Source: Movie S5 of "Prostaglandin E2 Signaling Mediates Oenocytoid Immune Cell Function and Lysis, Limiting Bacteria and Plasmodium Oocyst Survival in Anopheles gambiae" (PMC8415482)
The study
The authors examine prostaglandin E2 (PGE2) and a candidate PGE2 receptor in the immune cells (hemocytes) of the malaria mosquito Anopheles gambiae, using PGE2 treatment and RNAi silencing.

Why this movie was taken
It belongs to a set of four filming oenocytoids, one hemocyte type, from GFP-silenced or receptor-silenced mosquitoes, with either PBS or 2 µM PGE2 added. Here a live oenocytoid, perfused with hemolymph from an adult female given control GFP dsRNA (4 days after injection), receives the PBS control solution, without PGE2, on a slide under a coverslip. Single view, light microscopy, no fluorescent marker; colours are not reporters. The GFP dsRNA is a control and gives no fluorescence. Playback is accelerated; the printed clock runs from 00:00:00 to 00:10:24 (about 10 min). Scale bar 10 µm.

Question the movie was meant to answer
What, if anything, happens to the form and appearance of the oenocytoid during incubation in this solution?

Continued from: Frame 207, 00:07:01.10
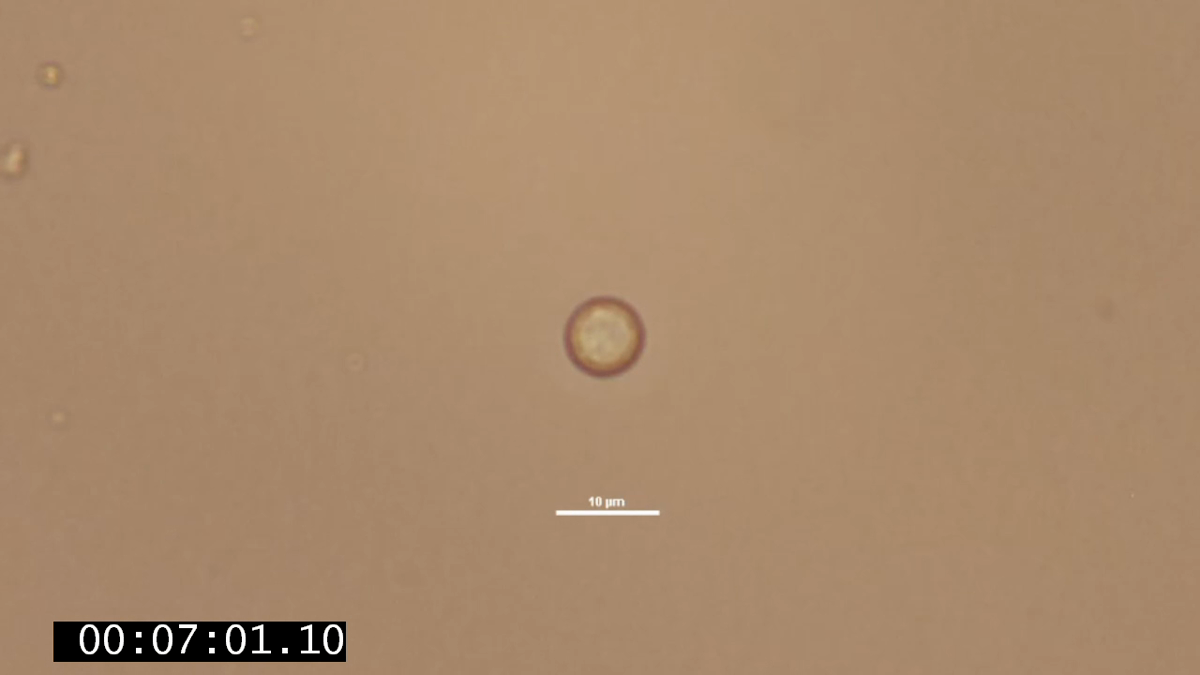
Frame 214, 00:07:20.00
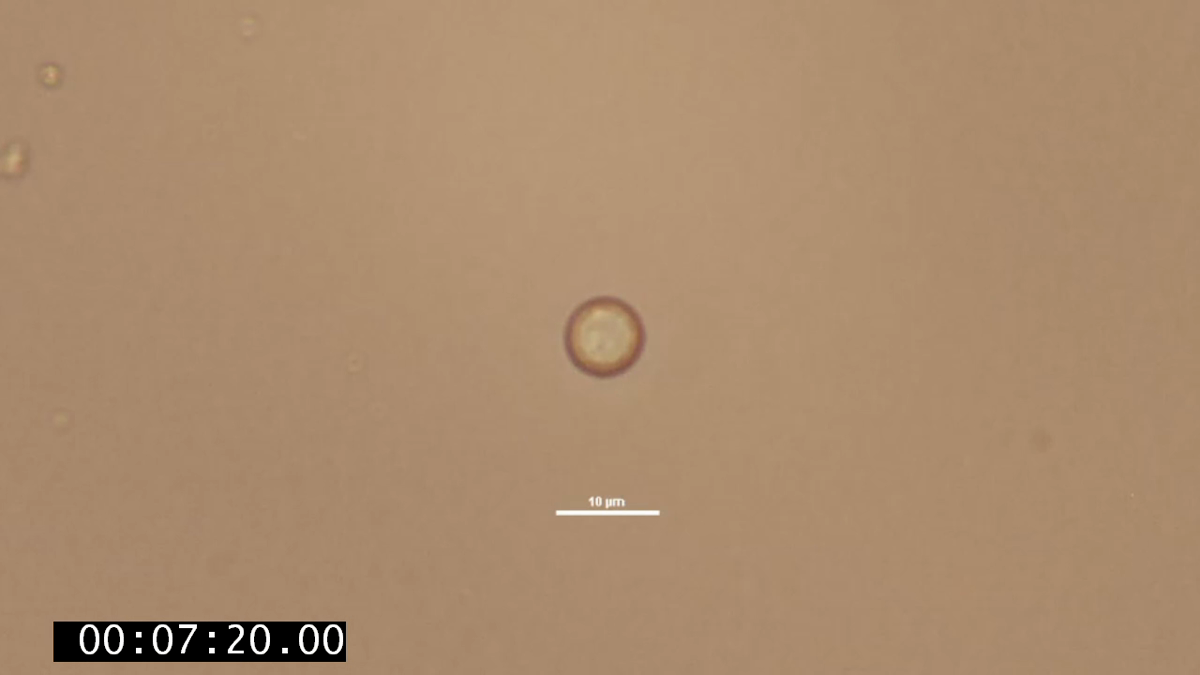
The oenocytoid does not visibly change over these 19 seconds: it remains round, about 8 µm across and in the same place, with an unbroken rim, no bleb and no loss of contrast. The pale mottling inside is rearranged slightly, but the faint stationary specks also lose some sharpness, so organelle jostling cannot be separated from focus. The fluid beside the cell shows no plume or fresh debris. That agrees with an intact membrane, although dilute soluble protein would be invisible without a label.

A dark free particle far from the cell travels roughly 14 µm in uneven steps, mostly sideways relative to the cell, and ends about 40 µm from its edge. Weak drift with Brownian jostling explains this without any pull from the oenocytoid. With the receptor presumably still expressed but no PGE2 added, the cell shows no sign of lysis at seven minutes twenty seconds.

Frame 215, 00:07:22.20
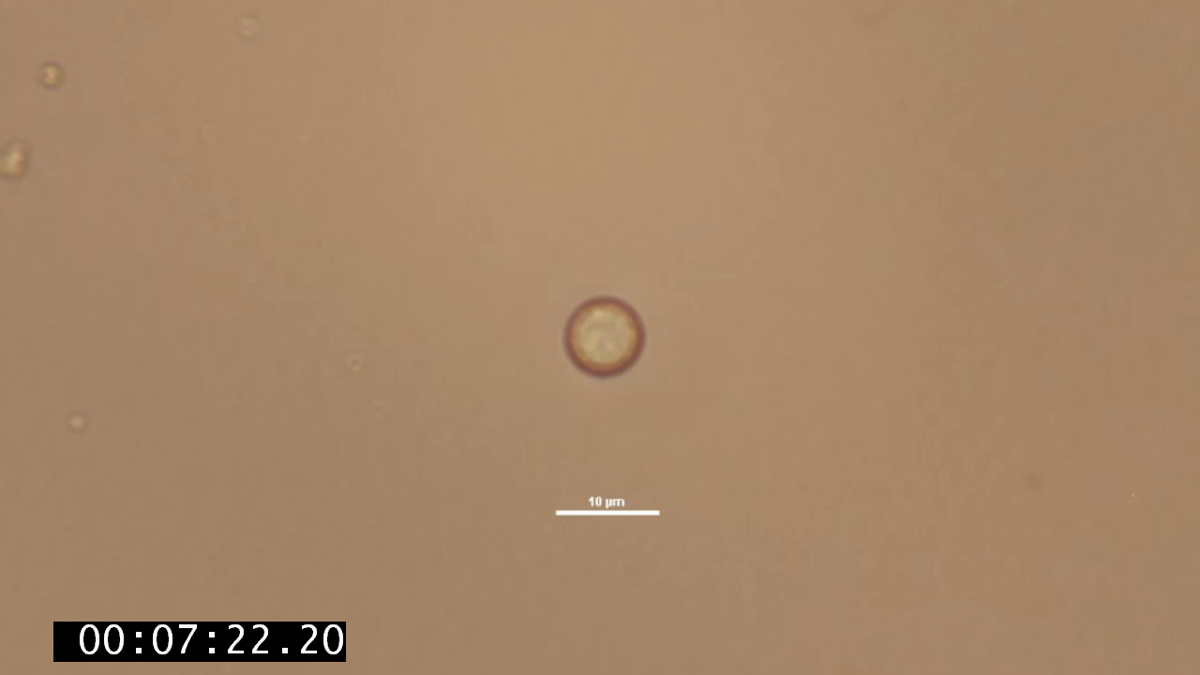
The oenocytoid does not visibly change in these two to three seconds: it stays round, about 8 µm across and fixed in place, with a continuous rim, no bleb and no loss of contrast. The fine mottling in its cytoplasm shifts slightly, but no more than between earlier neighbouring frames, so it is not evidence of active transport or vacuole growth. So short an interval rules out only an abrupt, large rupture.

Two free particles far from the cell move in different directions: a pale one about 1.5 µm toward it, and a dark one on the opposite side about 4 µm, mostly sideways and still roughly 40 µm from its edge. That fits Brownian motion, perhaps with local drift, better than a single uniform current, and shows no attraction to the cell. The oenocytoid's stillness again suggests it is settled or lightly held by the glass.

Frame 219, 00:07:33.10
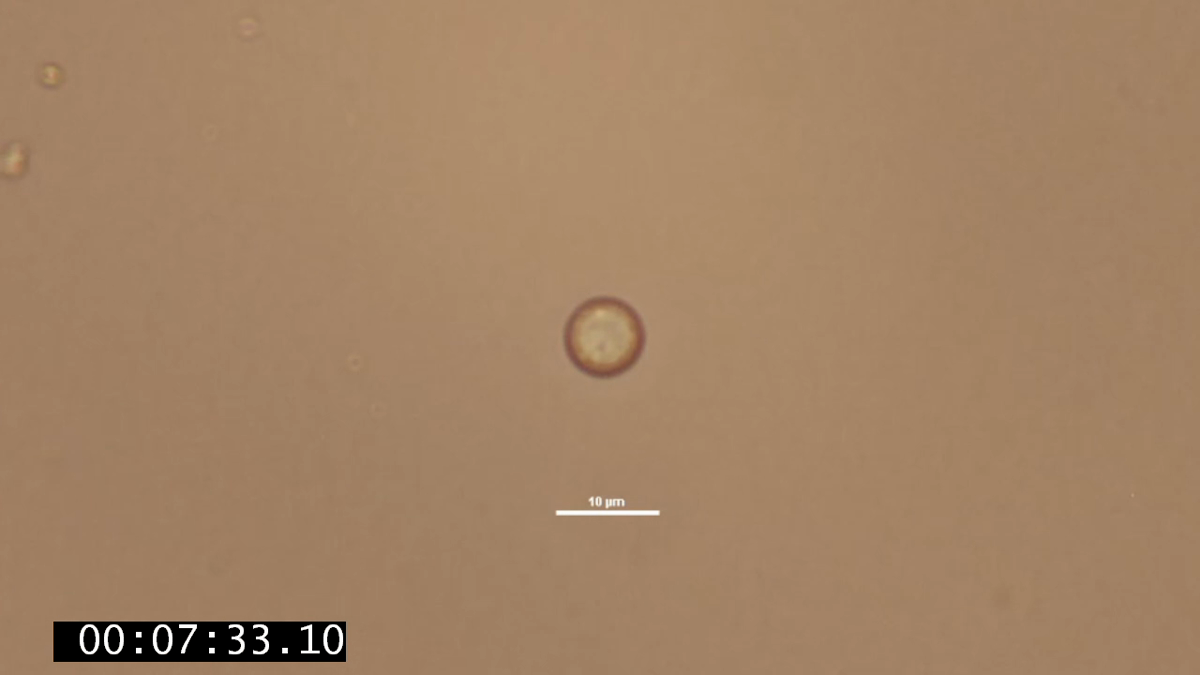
The oenocytoid does not visibly change over these ten to eleven seconds: it remains round, about 8 µm across and fixed in place, with an unbroken rim, no bleb and no loss of contrast. A small bright spot just inside the rim and a faint dark spot nearer the middle roughly keep their positions while the mottling around them flickers. The slow turning of the contents seen before seven minutes has therefore nearly paused, although ten seconds is too short to exclude turning of a few degrees. What the spots are is unknown.

The dark free particle far from the cell moves about 12 µm in uneven steps, all broadly the same way, and ends roughly 44 µm from its edge. Weak local drift therefore gains some weight over the purely random motion favoured in my last note. The pale particle on the other side fades and is no longer visible, probably because it left the focal plane; it was far from the cell, so it was not engulfed. PBS has still not triggered visible lysis.

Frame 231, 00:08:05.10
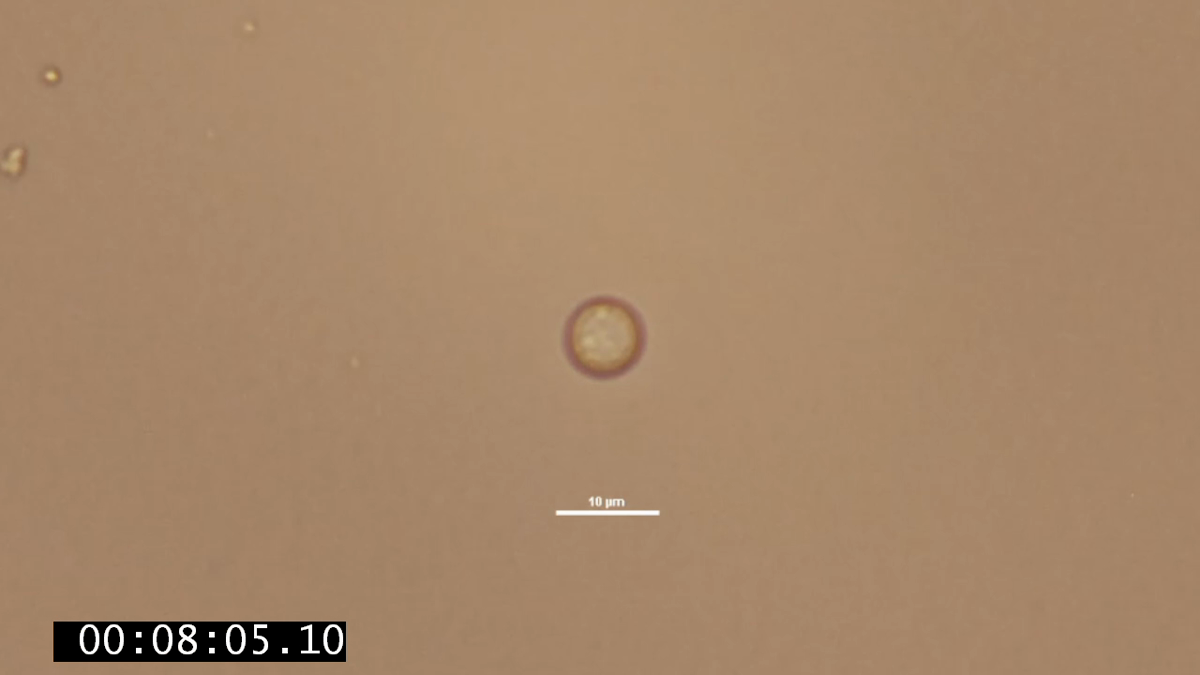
The oenocytoid stays intact and quiescent past eight minutes in PBS, still round, about 8 µm across and fixed in place, with no bleb, gap or expelled material. Near 7:49 its rim abruptly looks thicker and its centre paler, which could be mistaken for the start of clearing. The stationary debris blurs at the same moment and then sharpens, so this is a refocus. The slightly paler rim afterwards probably reflects the new focal plane too, since the cell's contrast then holds for ten seconds rather than fading as a leaking cell's might.

At this focus the cytoplasm shows several small bright inclusions, including the one just inside the rim, all roughly keeping their places. They are probably organelles or granules already present rather than newly formed, and their steadiness argues against vigorous streaming. The dark central spot from my last note is no longer distinct, so it may have been an optical effect rather than a structure. Lysis remains absent.

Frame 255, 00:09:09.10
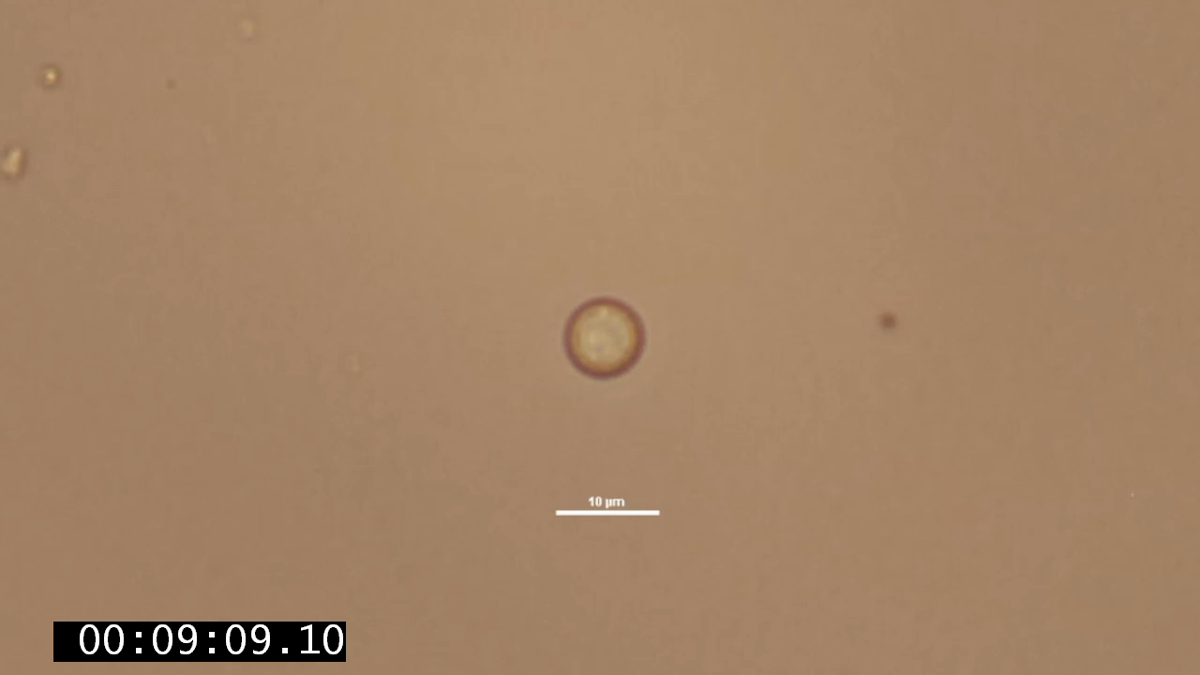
The oenocytoid remains intact past nine minutes in PBS, still round, about 8 µm across and fixed in place, with no bleb, gap or expelled material. Its rim looks softer and paler near 8:48, then darker by 8:58 as the stationary debris blurs. That recovery supports the focus explanation for the paler rim in my last note, because a cell losing cytoplasm would not be expected to regain contrast. Most of the bright inclusions become less distinct in the same refocus, but the one just inside the rim persists, so the change gives no evidence of granule discharge. That inclusion and the mottling creep less than about ten degrees further around, in the same sense as the earlier turn, so the slow rotation of the contents continues at a much lower rate.

A dark particle comes in from far outside, so the cell did not shed it. It keeps one general heading at about 0.7 to 0.9 µm/s for over 40 seconds, stronger evidence for local drift than earlier short steps. It ends about 24 µm from the edge; steady drift explains the approach without any attraction.

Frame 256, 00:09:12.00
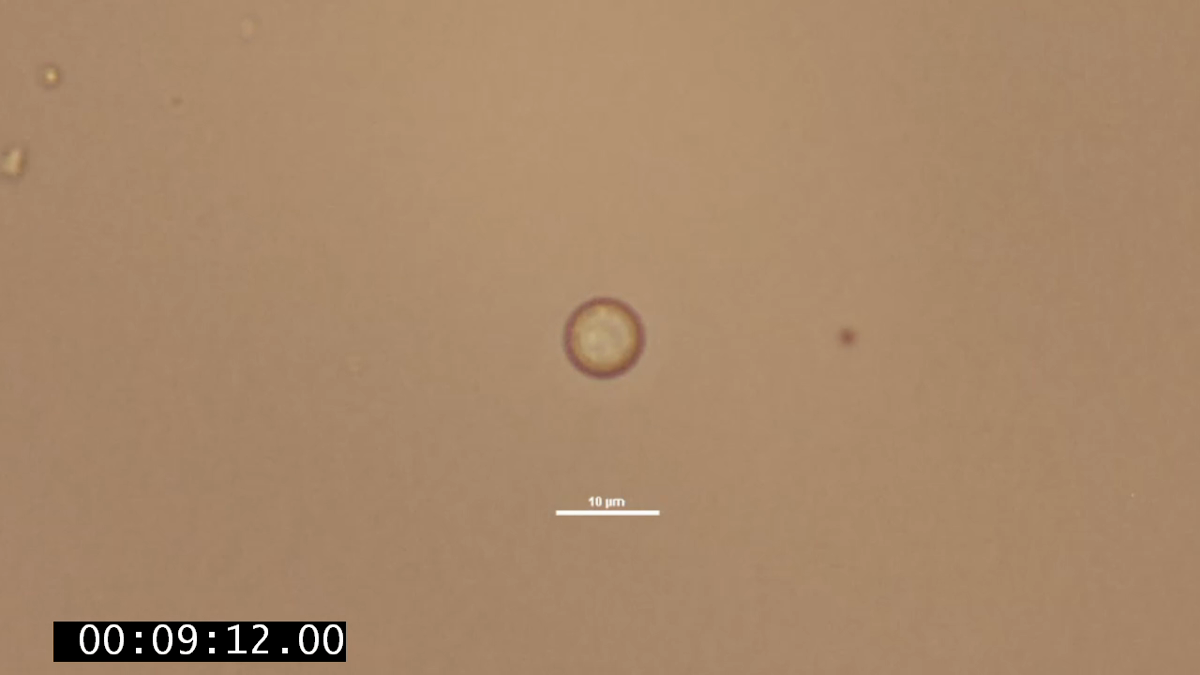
The oenocytoid does not visibly change over these two to three seconds: it remains round, about 8 µm across and fixed in place, with an unbroken rim and no bleb, clearing or expelled material. The inclusion just inside the rim keeps its position but looks fainter, and the mottling blurs slightly. Both changes are too small to separate from focus, so they do not indicate granule discharge.

The dark particle moves about 4 µm almost straight toward the cell and is now roughly 20 µm from its edge. One faster step does not show attraction, and the oenocytoid extends nothing toward it. A fainter speck on the far side moves less than 2 µm, in a different direction, which suggests local drift plus Brownian jostling rather than one uniform current. PBS has still not triggered visible lysis.

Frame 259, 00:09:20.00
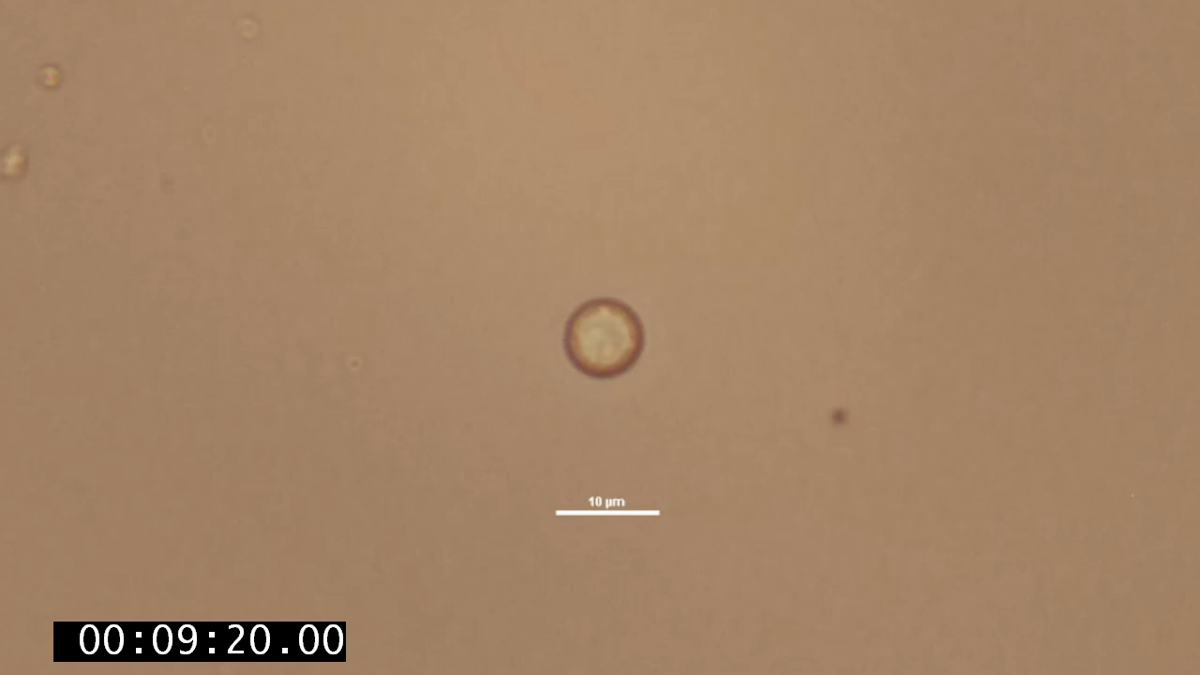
The oenocytoid remains intact and quiescent over these eight seconds, still round, about 8 µm across and fixed in place, with no bleb, gap or expelled material. Its rim looks paler and wider near 9:17, then darker at 9:20 as the stationary debris sharpens and blurs again, so a refocus explains this better than leakage followed by recovery. The bright inclusion just inside the rim stands out again in the same place, which supports my view that its fading was optical rather than granule discharge.

The dark particle turns from its approach and travels about 8 µm mostly sideways, staying roughly 20 µm from the cell. The faint speck on the far side moves a similar distance the same way, so a shared current of about 1 µm/s, with Brownian jostling, now fits better than the local drift I favoured last time. The cell does not move with that current, consistent with light contact with the glass.

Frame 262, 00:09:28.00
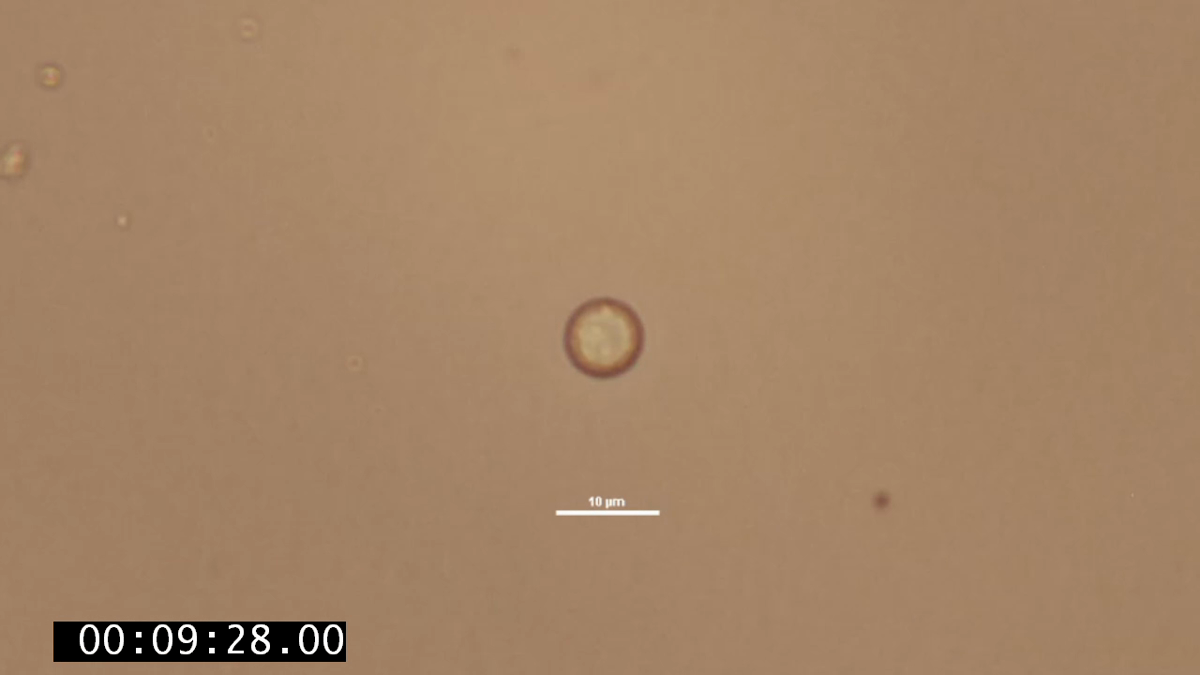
The oenocytoid remains intact and quiescent at nearly nine and a half minutes in PBS, still round, about 8 µm across and fixed in place, with an unbroken rim and no bleb, clearing or expelled material. The inclusion just inside the rim keeps its position and the rim keeps its contrast, so the cell is probably still holding its cytoplasm. The mottling shifts only as much as between earlier neighbouring frames.

The dark particle travels about 9 µm and is now roughly 27 µm from the cell edge, further evidence that its earlier approach was not attraction. A speck on the far side moves in the same general direction but diverges sideways, and changes from dark to pale, probably by moving through focus. Faint specks newly visible more than 20 µm away are unlikely to be cell debris: the one that can be followed first appears farther out and drifts inward. A shared current with local variation and Brownian jostling still fits.

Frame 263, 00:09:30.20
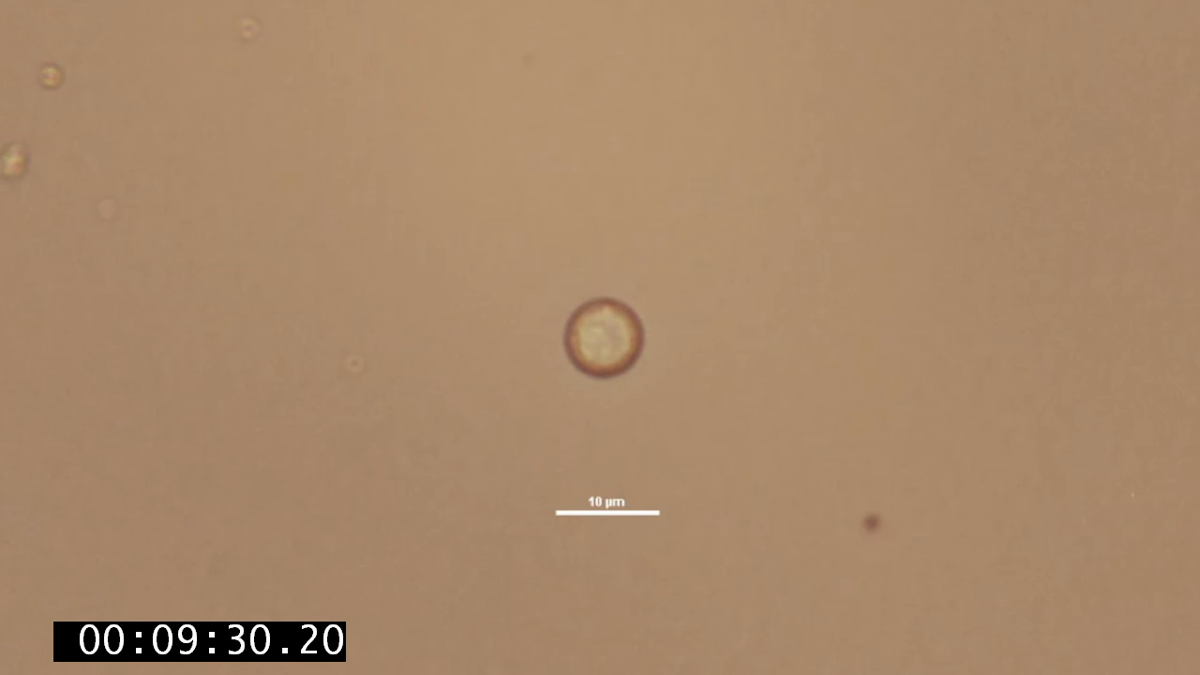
The oenocytoid does not visibly change over these two to three seconds: it remains round, about 8 µm across and fixed in place, with an unbroken rim and no bleb, clearing or expelled material. The inclusion just inside the rim stays put, and the mottling beneath it shifts only as much as between earlier neighbouring frames. So short an interval rules out only an abrupt rupture, but it extends the intact PBS baseline to nine and a half minutes.

The dark particle moves about 2.4 µm, mostly sideways relative to the cell, and stays roughly 27 to 28 µm from its edge. The pale speck on the far side moves slightly less, away from the cell, and blurs into a faint ring, probably by leaving focus. A third faint speck seems to move in yet another direction. Over this short step, Brownian motion with local drift fits better than the shared current I favoured before, and nothing suggests attraction to the cell.

